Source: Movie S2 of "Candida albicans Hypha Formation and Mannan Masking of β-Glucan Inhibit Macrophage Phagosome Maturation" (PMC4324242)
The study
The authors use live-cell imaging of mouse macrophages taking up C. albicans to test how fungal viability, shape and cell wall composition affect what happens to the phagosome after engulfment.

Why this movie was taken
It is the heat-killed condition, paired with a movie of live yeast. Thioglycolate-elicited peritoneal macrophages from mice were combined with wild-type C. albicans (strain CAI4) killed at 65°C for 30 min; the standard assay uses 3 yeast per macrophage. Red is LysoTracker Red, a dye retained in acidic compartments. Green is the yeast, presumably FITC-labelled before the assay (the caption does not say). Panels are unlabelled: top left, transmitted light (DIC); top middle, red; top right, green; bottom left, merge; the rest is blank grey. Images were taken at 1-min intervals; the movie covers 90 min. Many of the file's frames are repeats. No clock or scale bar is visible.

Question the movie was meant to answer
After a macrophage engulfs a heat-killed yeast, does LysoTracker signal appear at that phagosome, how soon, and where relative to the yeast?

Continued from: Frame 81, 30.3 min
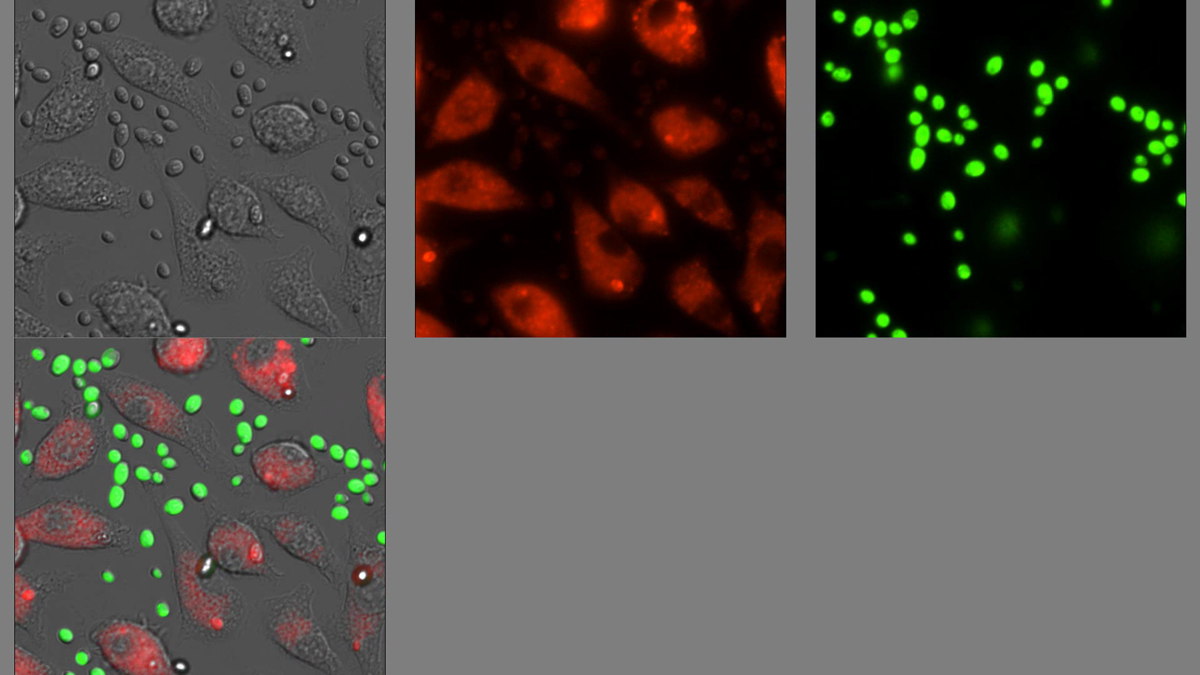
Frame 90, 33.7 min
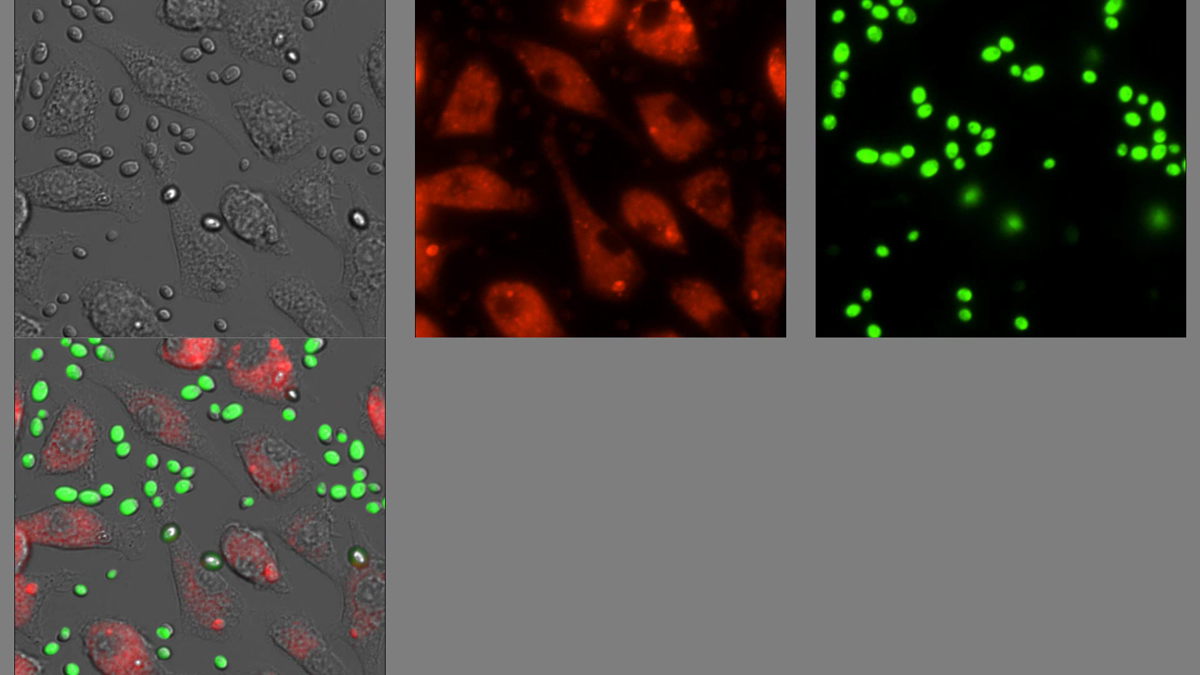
The tapered macrophage extends a process around two touching yeast and acidifies them, but only briefly. A large and a small yeast lie at the tip of its long, thin process at 31.0 min. By 31.8 min both carry strong LysoTracker, as a C-shaped rim on the small one and bands on the large one, and both labels dim together. The signal is still strong at 32.9 min. By 33.7 min it has gone from both, and both labels are bright again, although the same two yeast remain in focus at the tip. The opposite changes in two independent signals fit a true rise and fall of acidity, if the label is FITC. Because the pair changes together, the two probably share one compartment, which perhaps had not sealed fully or leaked. The process around them thickens and becomes weakly LysoTracker-positive and granular, as cytoplasm and acidic vesicles probably move in behind actin-driven extension.

Beside this process, another yeast is blurred and refractile by 33.7 min, so it may be riding high on it. The macrophage's earlier captured yeast remains high and unacidified after about 18 min, as does the one at the right edge after about 6 min. Both established phagosomes keep their LysoTracker spots, the tapered cell's staying in its body while its front extends.

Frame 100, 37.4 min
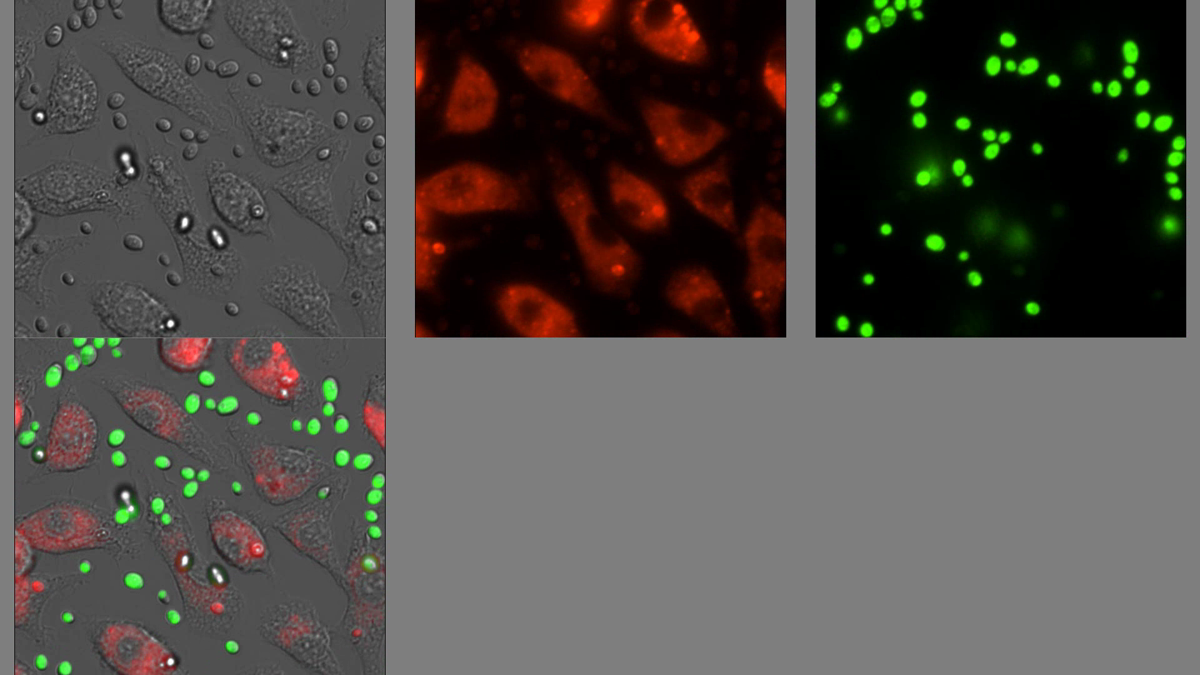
The yeast pair at the front of the tapered macrophage acidifies a second time and loses it again. Both are bright and without LysoTracker spots at 33.7 min; at 34.8 min strong LysoTracker returns to both, with dimmer label, and by 35.6 min it has gone and the label has recovered. The pair stays bright to 37.4 min although it lies inside the granular lobe. Losing acidity within a minute, in both yeast at once, points to an opening or leak in a shared compartment, not to slow failure of pumping. The yeast are dead, so growth cannot have torn the membrane. Meanwhile the thin process broadens into a thick, LysoTracker-positive lobe, and two other, high-riding yeast end up above it, blurred and refractile, so they are still probably on the surface, one about 21 min after capture.

The yeast chain pivots at the tip of the left-hand spread cell from 34.8 min, one member staying sharp while the rest rise out of focus, consistent with another loose tether. Yeast also blur against the upper-left and lowermost macrophages.

The right-edge yeast returns nearer to focus over its cell by 37.4 min, as yet without LysoTracker. The tapered cell's neighbour still holds its acidic compartment around a round body with faint yeast signal, and both phagosomes acidified earlier in the movie persist.

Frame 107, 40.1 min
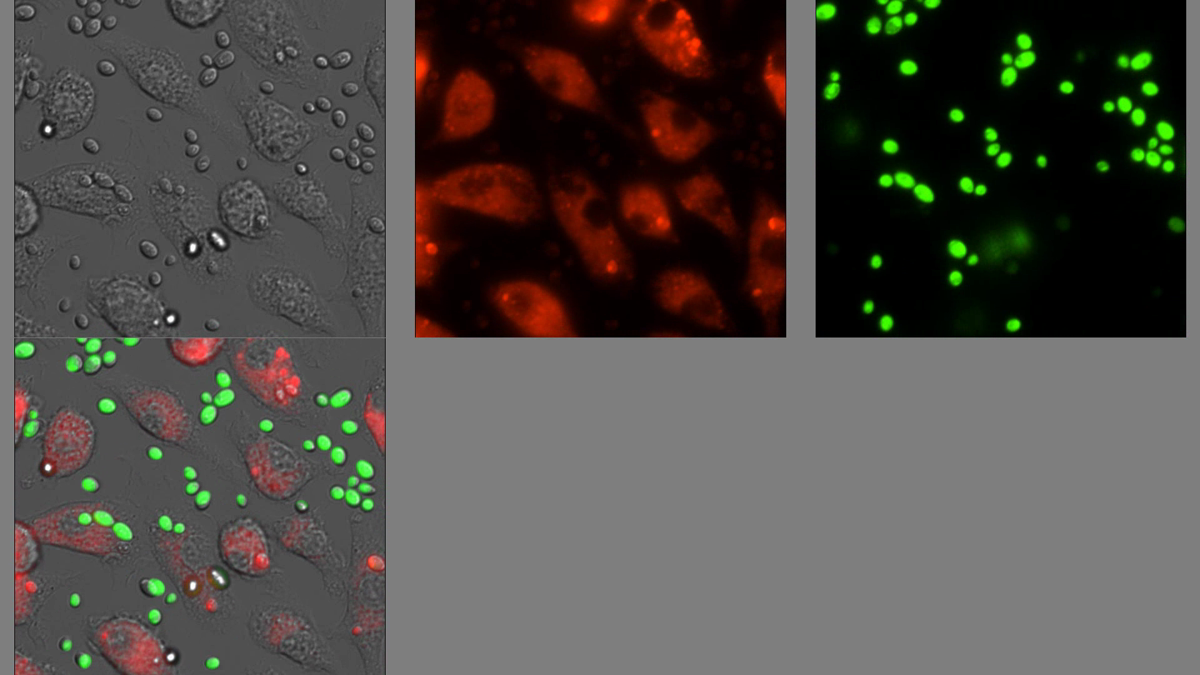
The right-edge macrophage has completed uptake and acidified another heat-killed yeast. The yeast probably caught there by about 30.3 min is sharp and bright over the cell at 38.2 min, when a small LysoTracker patch already marks one side of it. The patch strengthens at 39.3 min and is bright by 40.1 min, while the label falls to under half without blurring. Dimming in focus fits acid quenching, if the label is FITC. About 8 min were therefore spent on the surface or being drawn in, but acidification began within a minute of the yeast coming into focus, probably through V-ATPase pumping.

The upper-right macrophage also takes in the yeast that had blurred at its trailing end from about 28 min: it settles into focus inside the cell by 39.3 min, beside the older engulfed yeast, and its label dims as LysoTracker begins to rise at 40.1 min.

The three-yeast chain has swung onto the left-hand spread macrophage and lies sharp over its body by 39.3 min. Its members stay bright without matching LysoTracker spots, so internalisation is unproven. The pair in the tapered cell's front lobe is also bright, and by 40.1 min both yeast show as dark gaps in the LysoTracker-positive cytoplasm. They are therefore surrounded by cytoplasm but not acidified. This cell's two high yeast also remain unacidified.

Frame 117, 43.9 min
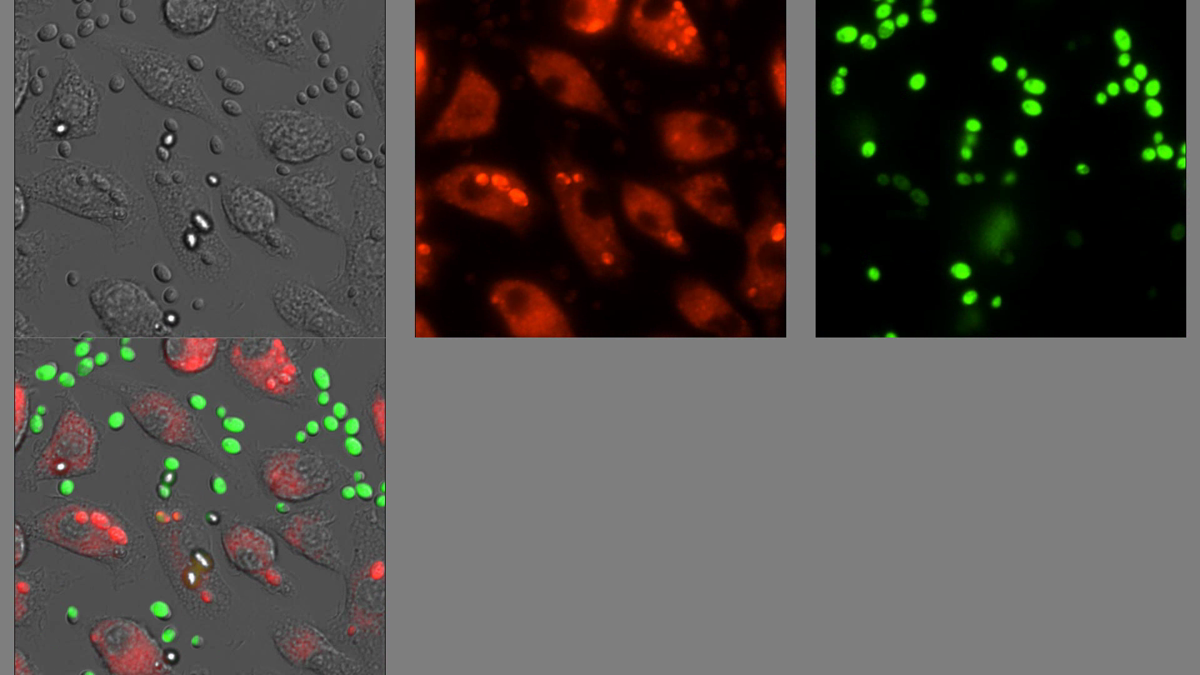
The left-hand spread macrophage has engulfed the whole three-yeast chain and acidified it, resolving the earlier uncertainty. All three labels dim together from 40.8 min while staying sharp. LysoTracker appears in the same image as uneven patches, strongest on the chain member farthest out, and brightens from that end: the outer yeast is near its maximum by 42.0 min, the middle one about a minute later. The joint label loss suggests one uptake event; the staggered LysoTracker rise suggests separate pockets or phagosomes filling in turn. V-ATPase pumping and lysosome fusion probably drive both. Patches at the yeast's edge merge until the signal covers each yeast.

The pair in the tapered macrophage's front lobe acidifies for a third time at 40.8 min, loses it completely at 42.0 min as the labels recover, regains some at 42.8 min and is bright and dimly labelled by 43.9 min. Repeated, synchronous reversal suggests a compartment that opens and reseals. In other work, phagosomes holding growing *C. albicans* hyphae show similar brief pH losses, attributed to membrane tears that are repaired [PMC6134096]; dead yeast cannot stretch the membrane that way, so incomplete closure is likelier here.

The tapered cell's high-riding yeast remain unacidified, while the right-edge phagosome persists.

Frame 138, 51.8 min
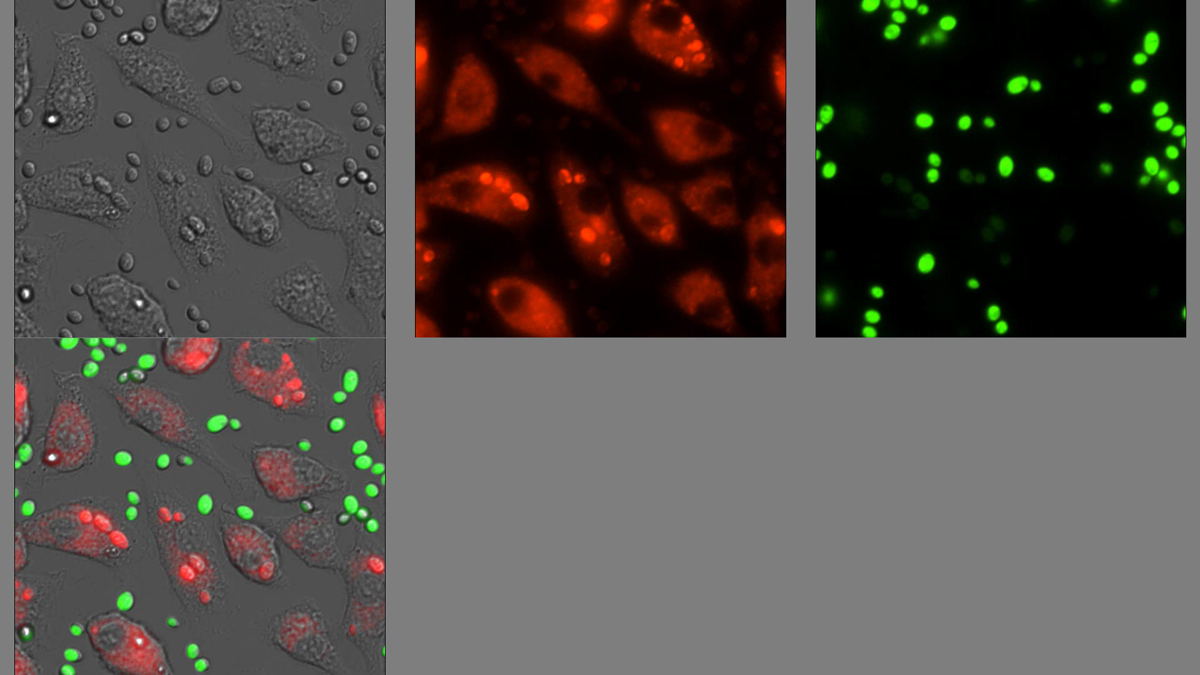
The tapered macrophage has finally internalised and acidified its two high-riding yeast, one about 29 min after it was caught. Both drop into focus within the cell body at 45.4 min, already dimmer than free yeast, and LysoTracker is already faintly there: a thin, incomplete ring at one yeast and a pale disc over the other. The signal is clear on both by 46.5 min, spreads over the yeast and approaches its maximum by about 48–49 min, as the label falls to roughly a sixth of the free-yeast level while staying sharp. This fits acid quenching, if the label is FITC, as V-ATPase pumps into newly sealed phagosomes. The ring suggests that acid first collects in the narrow space around the yeast, and that the dye or the acidity then reaches the yeast itself. It again points to a slow, variable capture-to-uptake step followed by acidification within minutes; here it had probably begun just before they came into focus.

The two unsteady yeast at the cell's upper end now stay dim with persistent LysoTracker spots, so any earlier leak or incomplete sealing has probably resolved. The three-yeast chain and the older phagosomes also remain acidic. Refractile particles on the upper-left and lowermost macrophages still lack distinct LysoTracker spots, so uptake there is unproven.

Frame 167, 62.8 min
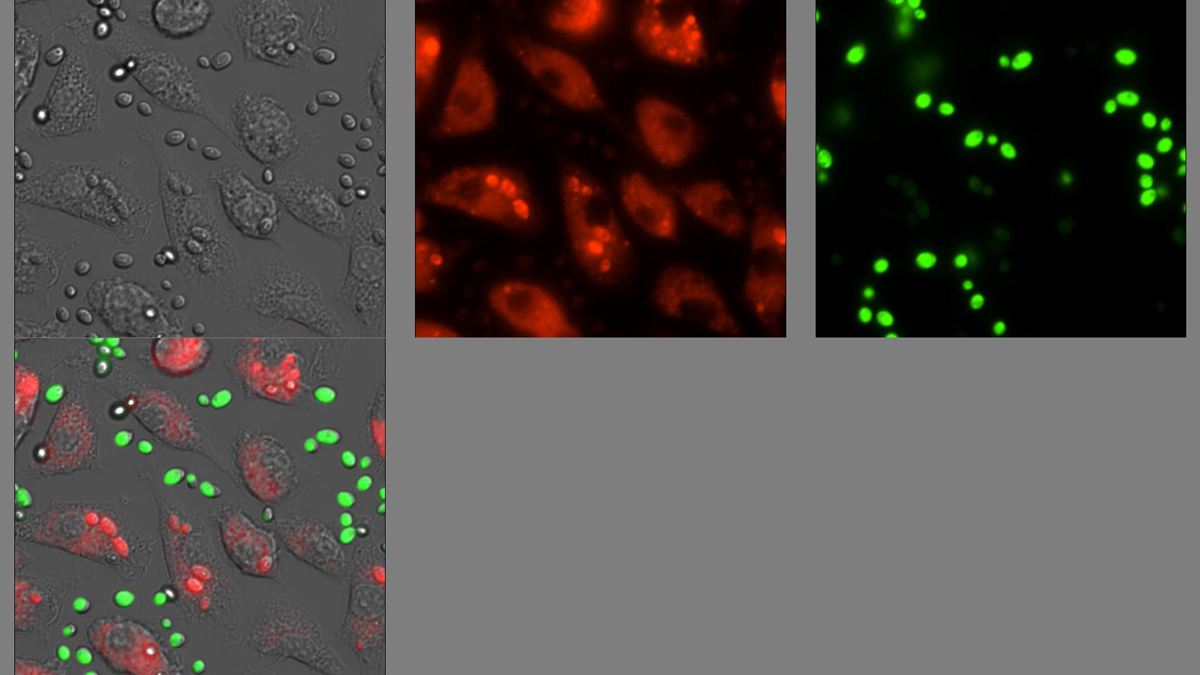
The macrophages are now maintaining the acidic phagosomes they already have rather than clearly adding new ones. The three-yeast chain in the left-hand spread cell and the yeast in the tapered macrophage stay faint in their own channel and keep their LysoTracker spots. For the chain this means about 20 min of stable acidity, which fits continued V-ATPase pumping balancing proton leak. The two unsteady yeast at the tapered cell's upper end do not brighten again, supporting a resolved leak or late sealing. Ovoid outlines remain visible inside some cells, so acidification has not visibly broken the yeast down.

Outside, contact still often fails. A yeast pair slides between the chain-bearing and tapered macrophages by 55.6 min without losing its label, and the blurred right-edge cluster is largely sharp and bright again at 62.8 min. New refractile, out-of-focus yeast sit at the tip of the upper-left elongated macrophage and beside the tapered cell's lower margin without LysoTracker spots, so they are probably surface-held. The lower-right macrophage spreads thinner, probably through actin-driven protrusion, without clear uptake.

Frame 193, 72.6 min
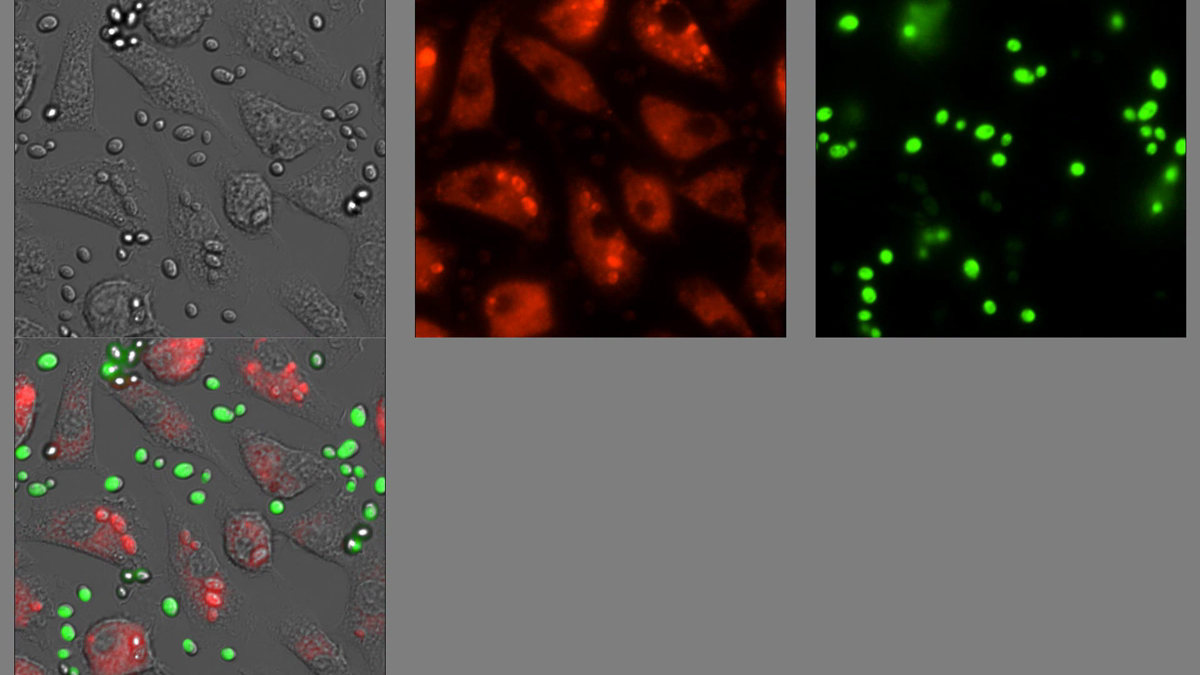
The macrophages keep their existing phagosomes acidic, but new contacts still do not become clear uptake. The chain-bearing cell and the tapered macrophage retain LysoTracker spots over faint yeast. The chain has now been acidic for about 30 min, consistent with continued V-ATPase pumping, and ovoid yeast are still recognisable inside both cells.

Yeast gather between the upper-left elongated macrophage and its rounded neighbour from 66.2 min, forming a refractile, out-of-focus cluster. Receptor tethering and yeast-to-yeast adhesion could build it, although fluid motion could deliver yeast there. A right-edge group also blurs from about 67.7 min and becomes refractile, and three yeast do so beside the chain-bearing cell between 71.1 and 72.6 min. None has a matching LysoTracker spot, so surface capture or lifting is likelier than acidification.

Contacts also fail: the yeast near the tapered cell's lower margin appears to rejoin a sharp, bright group by 64.3 min. Meanwhile, the tapered cell's neighbour rounds up with its acidic compartment, while the macrophage above it spreads again, probably through actomyosin contraction and actin protrusion respectively.

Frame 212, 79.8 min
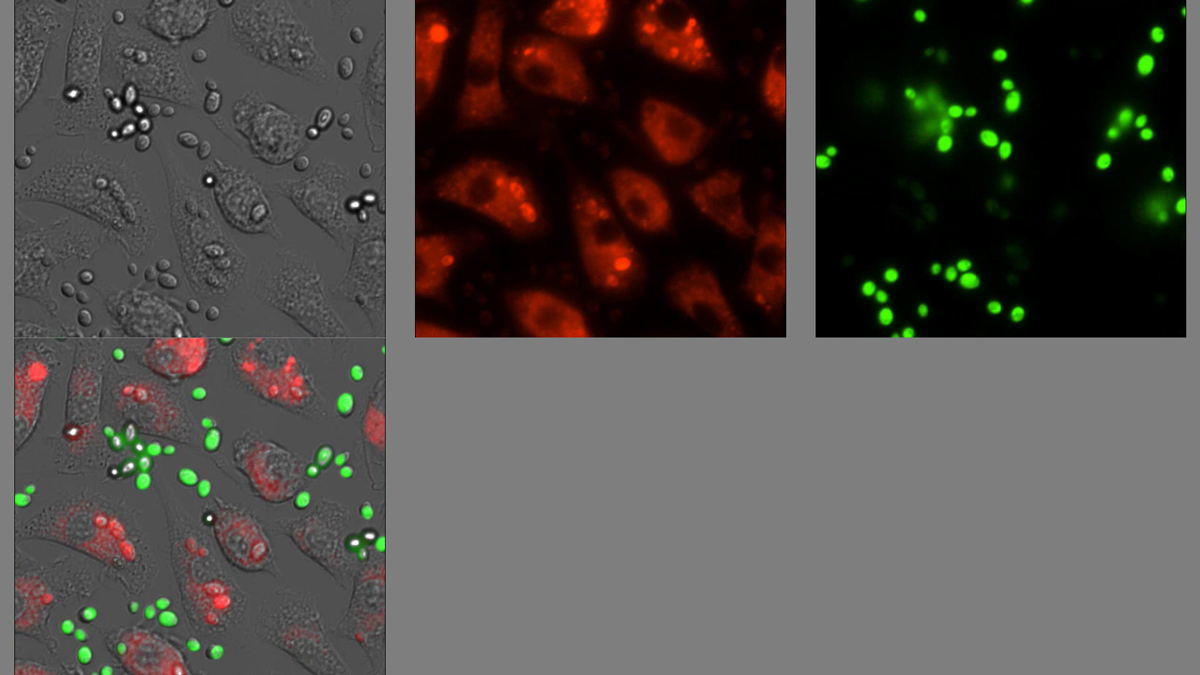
The upper-left elongated macrophage engulfs and acidifies two heat-killed yeast, ending the long period without clear new uptake. At 74.5 min a yeast at the edge of the refractile cluster is settling over this cell. By 75.6 min two yeast lie in focus within it, their labels already less than half those of free yeast, and LysoTracker is beginning at the smaller one. Both carry spots by 76.4 min, which brighten to about 78–79 min as the labels fall further. This fits acid quenching, if the label is FITC, and again places acidification within a minute or two of the yeast coming into focus, though sealing itself is not visible. The cell also broadens, so actin-driven spreading may have helped draw them in. The rest of the cluster shifts along this cell's margin toward the chain-bearing macrophage and keeps bright, partly blurred label, so neighbours in one cluster can meet different fates.

The three yeast beside the chain-bearing cell regain sharp, bright label by 74.9 min, so they were not engulfed. A yeast blurs at the edge of the tapered cell's neighbour from about 77.5 min and becomes refractile without its own LysoTracker spot, consistent with surface capture. Older phagosomes keep their spots, and yeast outlines persist inside them.

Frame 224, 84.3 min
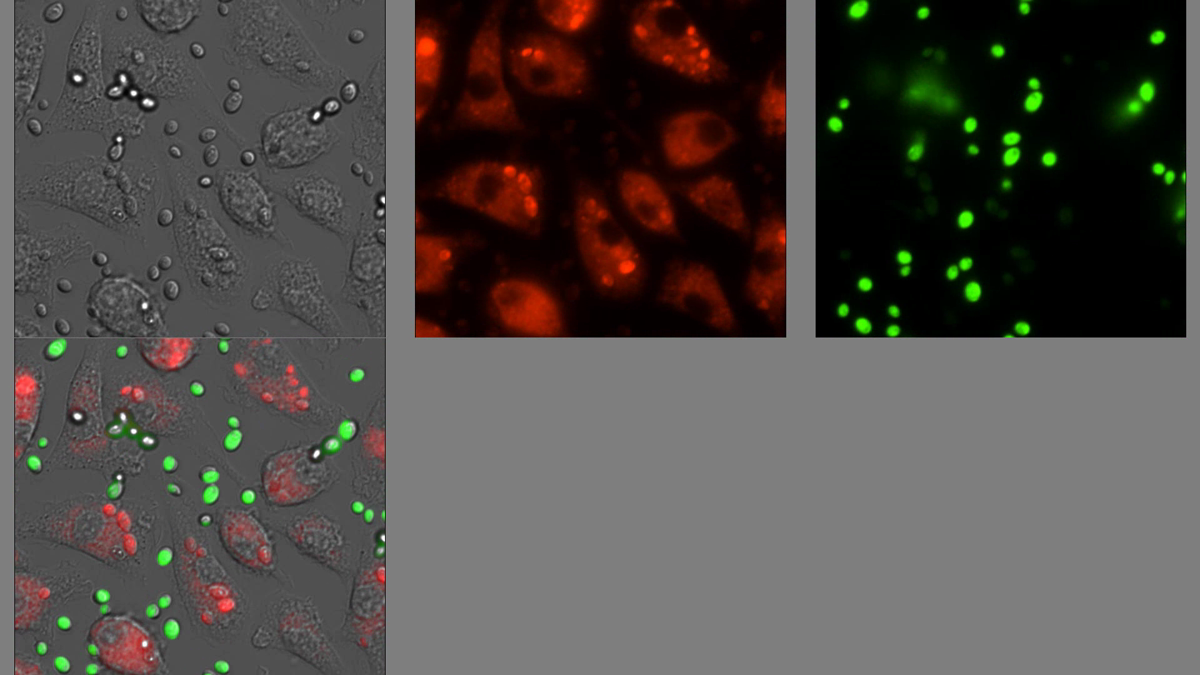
The upper-left elongated macrophage keeps its two recently acidified yeast, while most of the neighbouring cluster comes apart outside it. Paired LysoTracker spots persist over faint yeast label, supporting the earlier uptake reading. By 84.3 min only a short refractile, out-of-focus chain remains over this cell's margin, while other cluster members have moved away with bright label. Weak yeast-to-yeast adhesion, sparse receptor engagement and fluid motion could together explain this loss.

The pear-shaped macrophage right of centre stretches toward a yeast chain by 83.6 min and meets it end-on by 84.3 min. The nearest member is refractile and the far one sharp and bright, with no distinct LysoTracker spot. This suggests a chain tethered and tilted at its tip, probably by receptors and actin-driven protrusion, before any engulfment.

The right-edge cluster blurs and sharpens repeatedly, so it is not being internalised. The chain in the left-hand spread cell stays acidic, now over 40 min, as do the tapered macrophage's phagosomes, consistent with sustained V-ATPase pumping.

